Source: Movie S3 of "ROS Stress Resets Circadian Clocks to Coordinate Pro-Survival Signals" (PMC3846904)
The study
The authors give cultured mammalian cells a short pulse of hydrogen peroxide (typically 5 mM for 10 min) and test how the clock protein BMAL1, the heat shock factor HSF1 and their phosphorylation by the kinase CK2 affect the clock response and cell survival.

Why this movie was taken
It is one of a pair following apoptosis signalling after the pulse. The cells are mouse embryonic fibroblasts lacking their own BMAL1 and carrying re-introduced wild-type BMAL1; the companion movie uses BMAL1-S90A, which lacks a CK2 phosphorylation site. Green is CellEvent Caspase-3/7 Green, a dye that fluoresces in cells with active caspase-3/7, a marker of early apoptosis. Single panel, live time-lapse fluorescence on an Olympus LV200, 25 frames. A clock is printed at the top, from 00:00 to 001:00:07; its units are not stated (possibly days:hours:minutes, so about 1 h per frame, but this is unsure). No scale bar is given.

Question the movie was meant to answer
After the peroxide pulse, do cells with wild-type BMAL1 show caspase-3/7 activity, in how many cells, and when?

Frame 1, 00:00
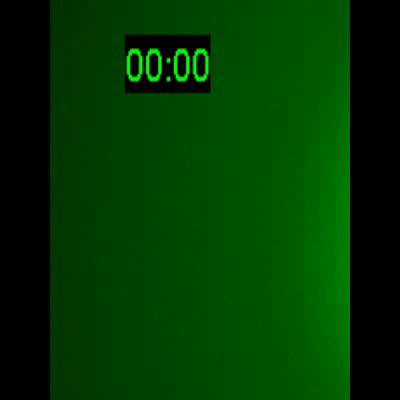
These fibroblasts start with no detectable executioner caspase activity: no nucleus or cell body stands out with CellEvent signal above a smooth background. The dye is a DEVD peptide joined to a DNA-binding fluorophore. It stays dim until caspase-3 or -7 cuts the peptide, and the freed dye then lights up on DNA, so a dying cell should appear as a bright nucleus. The rise toward one edge is too broad and featureless to be cells and is probably uneven background light. Because healthy cells are dark here, the frame cannot show how many are present, so a later count of positive cells will lack a denominator.

The cells have only re-introduced BMAL1, which normally pairs with CLOCK to drive rhythmic transcription; in other work, CK2 phosphorylation at S90 promotes its nuclear entry. Peroxide oxidises proteins, lipids and DNA. Cells may respond with antioxidant and HSF1-driven chaperone programmes, or, if damage wins, mitochondria release cytochrome c, which activates caspase-9 and then caspase-3/7. The movie tests how often cells with phosphorylatable BMAL1 cross that threshold. A dark start fits the delay this cascade usually needs, but says nothing yet about survival, and very severe oxidation can also kill by necrosis without caspase activity.

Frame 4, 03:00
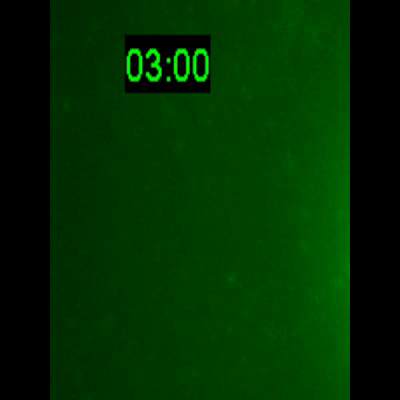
A few fibroblasts may be beginning to activate caspase-3/7, though only weakly and without any full switch-on. Small, dim foci of CellEvent signal have emerged from a field that was almost blank. The first hazy patches are present by 01:00, and by 03:00 there are scattered compact spots, two of them distinct, each less than a third brighter than its surroundings. One of these roughly doubles in contrast in the same place between 02:00 and 03:00, which suggests cleaved dye building up on the DNA of a single cell rather than flicker.

Each cell crosses its own threshold for mitochondrial release, so a uniform peroxide pulse can still give a scattered, staggered start. In many cell types, caspase-3 activity rises within minutes once release occurs; this slow, faint rise may instead mean partial activation, which other cells can survive when only a few mitochondria are permeabilised [PMC4352766]. Uncleaved dye being taken up, autofluorescence or cells settling into focus would fit at least as well, because the haze rises in several places together, and the fading background makes dim cells easier to see. Widespread apoptosis is not evident by about 3 h, if the clock counts hours.

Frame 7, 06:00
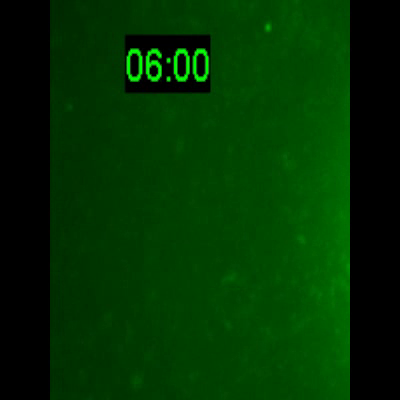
One fibroblast has probably switched on caspase-3/7 fully: a compact, nucleus-like CellEvent signal, brighter than any other focus so far, stands out at 06:00 where nothing distinct was present at 05:00. Such a jump within one interval fits the all-or-none behaviour known from other cells, where cytochrome c release and loss of caspase inhibition by XIAP let caspase-3 activate quickly. A dying cell or fragment drifting in could look the same, so persistence in later frames matters.

Other cells respond more gradually. One focus emerges by 04:00, is clearer by 05:00 and remains at 06:00, while another becomes distinct only at 06:00. The stronger 03:00 focus has become elongated rather than much brighter, which weakens my reading of dye building up on one nucleus; it may be cytoplasmic signal or autofluorescence in a still-spread cell. Positive cells remain few and staggered, suggesting that individual cells differ in damage or antioxidant capacity.

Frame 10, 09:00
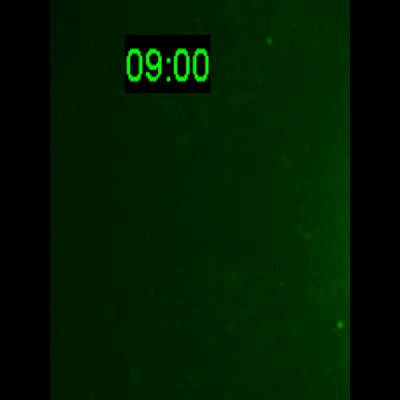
A second fibroblast has probably switched on caspase-3/7 abruptly: a compact, intense CellEvent signal appears at 09:00 near the brighter edge, with nothing comparable there at 08:00. The first strongly positive cell persists from 06:00 to 09:00. Its recorded signal halves at 09:00, but the whole field drops by almost as much, so it stays about twice as bright as its surroundings, as expected if cleaved dye stays bound to condensed DNA; a transient flash is ruled out. It also moves steadily, while the faint foci shift less. A rounded, loosely attached dying cell could move this way, as could a drifting corpse or fragment; the new signal is open to the same doubt until it persists.

The faint cells do not progress to full activation. They stay diffuse and roughly constant to 08:00, suggesting sublethal cleavage or autofluorescence. Their weakening at 09:00 coincides with the same drop in background, so it cannot be read as caspase shutting off. Two strongly positive cells by 09:00 means sparse, unsynchronised death, not a wave.

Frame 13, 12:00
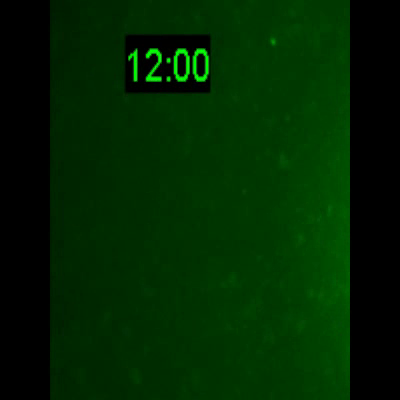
Apoptosis remains sparse, and positive cells are now being lost as well as gained. A third intense, compact CellEvent focus appears by 10:00 near the brighter edge but is gone by 11:00, leaving only faint specks nearby. A fibroblast could have activated caspase-3/7, fragmented into apoptotic bodies and detached; a floating corpse passing through focus would look the same, and hourly frames cannot separate these. A weaker focus, cut by the opposite end of the field, shows at 10:00 only, so it may be a corpse passing through. A small dim one in the interior appears at 10:00 and fades by 12:00. The second positive cell persists to 10:00, so it was not a single-frame flash, but it has shifted toward the field margin and is missing by 11:00, probably having drifted out. Only the first remains bright at 12:00, about six hours after onset if the clock counts hours. Counts at one moment therefore underestimate cumulative death.

The faint patches show again in the same places as the background rises, at about the same contrast over their surroundings as before, supporting the view that their dimming at 09:00 was not caspase shutting off and giving no sign of further activation.

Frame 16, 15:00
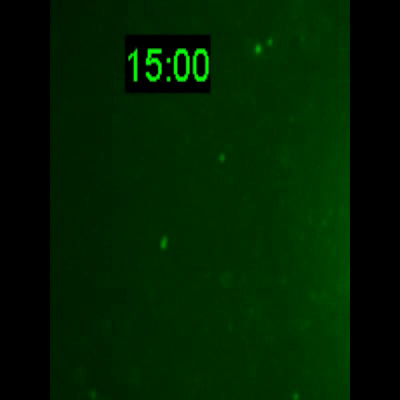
Fibroblasts now appear to be entering apoptosis more often: about six compact CellEvent foci are present at 15:00, against one at 12:00. Onsets are still staggered. One cell at the field margin becomes positive at 13:00, a second marginal cell and a central one at 14:00, and two more, including the brightest, at 15:00. The 14:00 cells appeared as the background fell, so brighter illumination cannot explain them. Both marginal cells and the central one persist, which supports real caspase-3/7 cleavage, though the marginal two could have drifted in; the 13:00 one lies close to where a focus showed briefly at 10:00 and may be the same cell returning. The 15:00 pair still need confirming.

A late rise fits slowly accumulating damage, with cells crossing the mitochondrial threshold after repair or protective programmes fail; this is a guess. The first positive cell barely moves now and stays about twice as bright as its surroundings; its small changes in brightness follow the background, so there is no sign that its dye or DNA is being lost nine hours after onset. The new focus beside it is larger and brighter, so it is probably a neighbouring cell rather than a fragment. The faint patches have not visibly become these strong cells.

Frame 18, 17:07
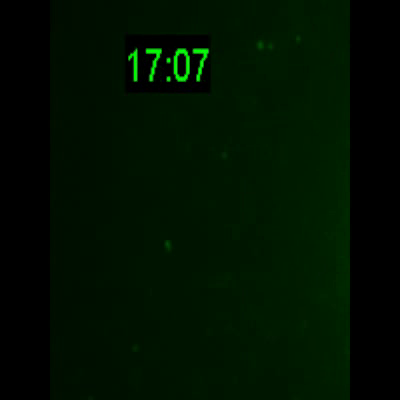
Fibroblasts keep entering apoptosis one at a time, with turnover rather than a surge: about six compact CellEvent foci are present at 17:07, as at 15:00, but not all are the same cells. A new positive cell appears near the bright pair at 16:00 and is still there at 17:07. Another appears at 17:07, in a region with no distinct focus an hour earlier. Both stand out against a falling background, so brighter illumination cannot explain them, though the last could still be a drifting corpse.

Both foci that were new at 15:00 persist, which supports lasting dye cleavage. One is elongated and changes its tilt, and the pair shift relative to each other, as loosely attached dying cells might. The two marginal cells fade or leave, one still leaving a trace.

Most foci dim along with the background, so this does not show caspase shutting off. The faint patches are mostly lost for the same reason, so their state is unknown.

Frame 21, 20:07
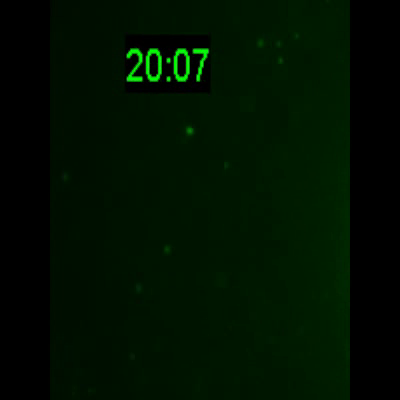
More fibroblasts now enter apoptosis than are lost: about ten compact CellEvent foci are present at 20:07, against six at 17:07. All six earlier cells persist, so the turnover I described has given way to accumulation. No clear new focus appears at 18:07. Two appear at 19:07, one intense and one faint near the margin, and two more at 20:07, one beside the old pair. The older cells do not brighten to match, so illumination cannot explain these onsets.

The intense cell goes from undetectable to bright within one interval, then holds steady, as expected if caspase-3/7 activates abruptly and the cleaved dye stays on DNA. The 20:07 pair are unconfirmed. The focus first seen at 17:07 persists, making a passing corpse less likely.

The old pair separate further, consistent with loosely attached dying cells. Such late onsets probably reflect slow secondary damage, though clearance too slow to remove corpses also raises the count.

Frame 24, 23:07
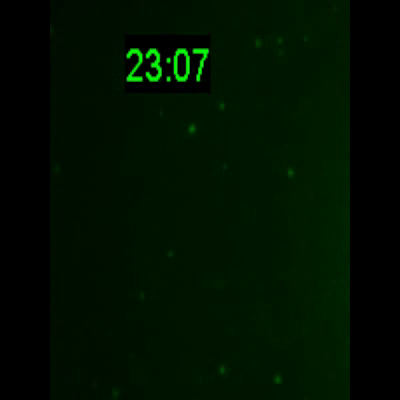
Fibroblasts now enter apoptosis in the largest single burst so far: three bright new CellEvent foci appear within the hour to 22:07, where earlier hours brought at most two. About fifteen compact foci are present at 23:07, against ten at 20:07, a net gain like that from 12:00 to 15:00. The rise is uneven. At 21:07 only faint signal gains near one margin. By 22:07 weaker foci have joined the three bright ones, including one cut by the field edge that is dimmer an hour later, and the marginal signal has strengthened. Another bright focus becomes distinct at 23:07, after at most a trace an hour before. The 22:07 onsets come as the background falls, and the three bright foci persist to 23:07, so rapid caspase-3/7 activation remains the best reading, though drifting dead cells could contribute.

Nine of the earlier ten foci remain, including the intense 19:07 cell; one faint focus is lost, and one in the cluster fades to about half its contrast over its surroundings, perhaps through DNA breakdown or loss of focus. Wild-type BMAL1 therefore does not prevent late death, which probably reflects unrepaired secondary damage. Without a total cell count or the S90A comparison, its protective effect cannot be judged here.

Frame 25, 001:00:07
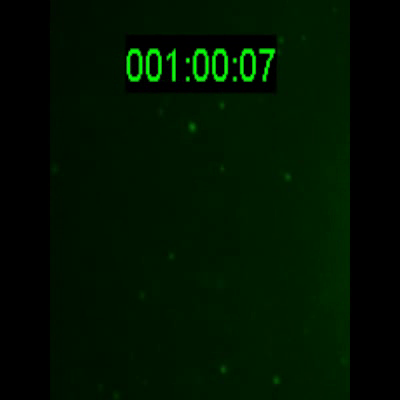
The burst of new deaths pauses over this last interval: most fibroblasts that have already activated caspase-3/7 keep their signal, but no strong new CellEvent focus appears. One faint focus emerges near the brighter margin, but the background also rises slightly, so it is unconfirmed. About fourteen foci remain visible. Two are lost. One lies under the widened clock label, so it does not show a cell being cleared. The other, cut by the field edge, has faded over two hours from its appearance at 22:07; it probably drifted out, although dye loss or detachment would look the same. The three bright 22:07 cells that remain in view persist, one of them shifting position, as a loosely attached dying cell might. Their persistence supports cleaved dye held on DNA, although it cannot show that caspase is still active.

The rollover from 23:07 to 001:00:07 fits a clock in days, hours and minutes. Wild-type BMAL1 cells therefore show sparse caspase activation from about 6 h on this clock, with most onsets after about 13 h, probably as unrepaired damage pushes individual cells past threshold. One quiet hour cannot show that death has stopped, and protection still needs the S90A comparison and total cell counts.

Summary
Caspase-3 and -7 are the proteases that carry out apoptosis; here they cleave CellEvent, freeing a dye that brightens on DNA. Fibroblasts with wild-type BMAL1 began without detectable activity at 00:00. Faint, diffuse patches emerged by 01:00–03:00 but did not clearly become strong positives. The first compact, nucleus-like focus appeared at 06:00. Activation stayed rare until 12:00, when one strong focus remained, then rose to about six foci at 15:00 and 17:07, ten at 20:07 and fifteen at 23:07. About fourteen were visible at 001:00:07: one was hidden by the clock label and one at the field edge had faded.

Strong foci usually appeared within an hourly interval and often persisted for hours, fitting abrupt caspase activation and retention of dye on DNA. The first positive cell kept a signal close to twice its surroundings for most of 18 hours. Background fell to about a third over the movie, so brighter illumination cannot explain the late rise. Individual cells probably crossed a mitochondrial threshold at different times as oxidative damage went unrepaired, but mitochondria and damage were not imaged. The BMAL1, CK2 and HSF1 steps were not visible either.

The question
Partly answered. Yes, some cells with wild-type BMAL1 probably activate caspase-3/7: first at 06:00, mostly from 13:00, reaching about fifteen visible foci at 23:07. The frames at 00:00, 06:00, 15:00, 20:07 and 001:00:07 show the progression. Persistence supports true positives, although drifting corpses and fragments limit the count, and simultaneous foci underestimate total deaths because some cells vanish.

Negative cells are invisible, so no percentage can be given. The clock's zero relative to the pulse is not stated, necrosis would be missed, and there is no untreated control. The S90A companion movie shows many more foci from about 12:00, but mostly dim ones, and it is displayed with a different background and noise. Counts of high-contrast foci do not clearly exceed those here, so the two movies alone do not settle whether wild-type BMAL1 protects cells.

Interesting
First, most activation was late. Secondary damage or failing protective programmes could explain this, as could stress from long imaging. I am fairly sure of the late rise, unsure of its cause. Imaging untreated cells alongside peroxide-treated cells with reporters for oxidation, HSF1 activity and mitochondrial release would separate these.

Second, several positives accumulated near the first strong cell, with a close group of four by 20:07. Dying neighbours may share damage or lineage, or release harmful signals; fragments or drifting corpses could also gather. Confidence is low. Nuclear labelling, lineage tracking and a spatial test against randomly placed deaths, with and without medium flow, would help.

Third, the early faint patches stayed diffuse, at most about a third brighter than their surroundings, without clearly becoming strong foci. They could reflect sublethal caspase activity, which cells can survive when few mitochondria are permeabilised [PMC4352766], or dye uptake or autofluorescence. Similar haze appears early in the S90A movie, so it is not peculiar to wild-type cells. I am fairly sure the patches are real, but not that caspase causes them. Dye-free controls, a caspase inhibitor and a second caspase reporter, with tracking of survival, would test this.

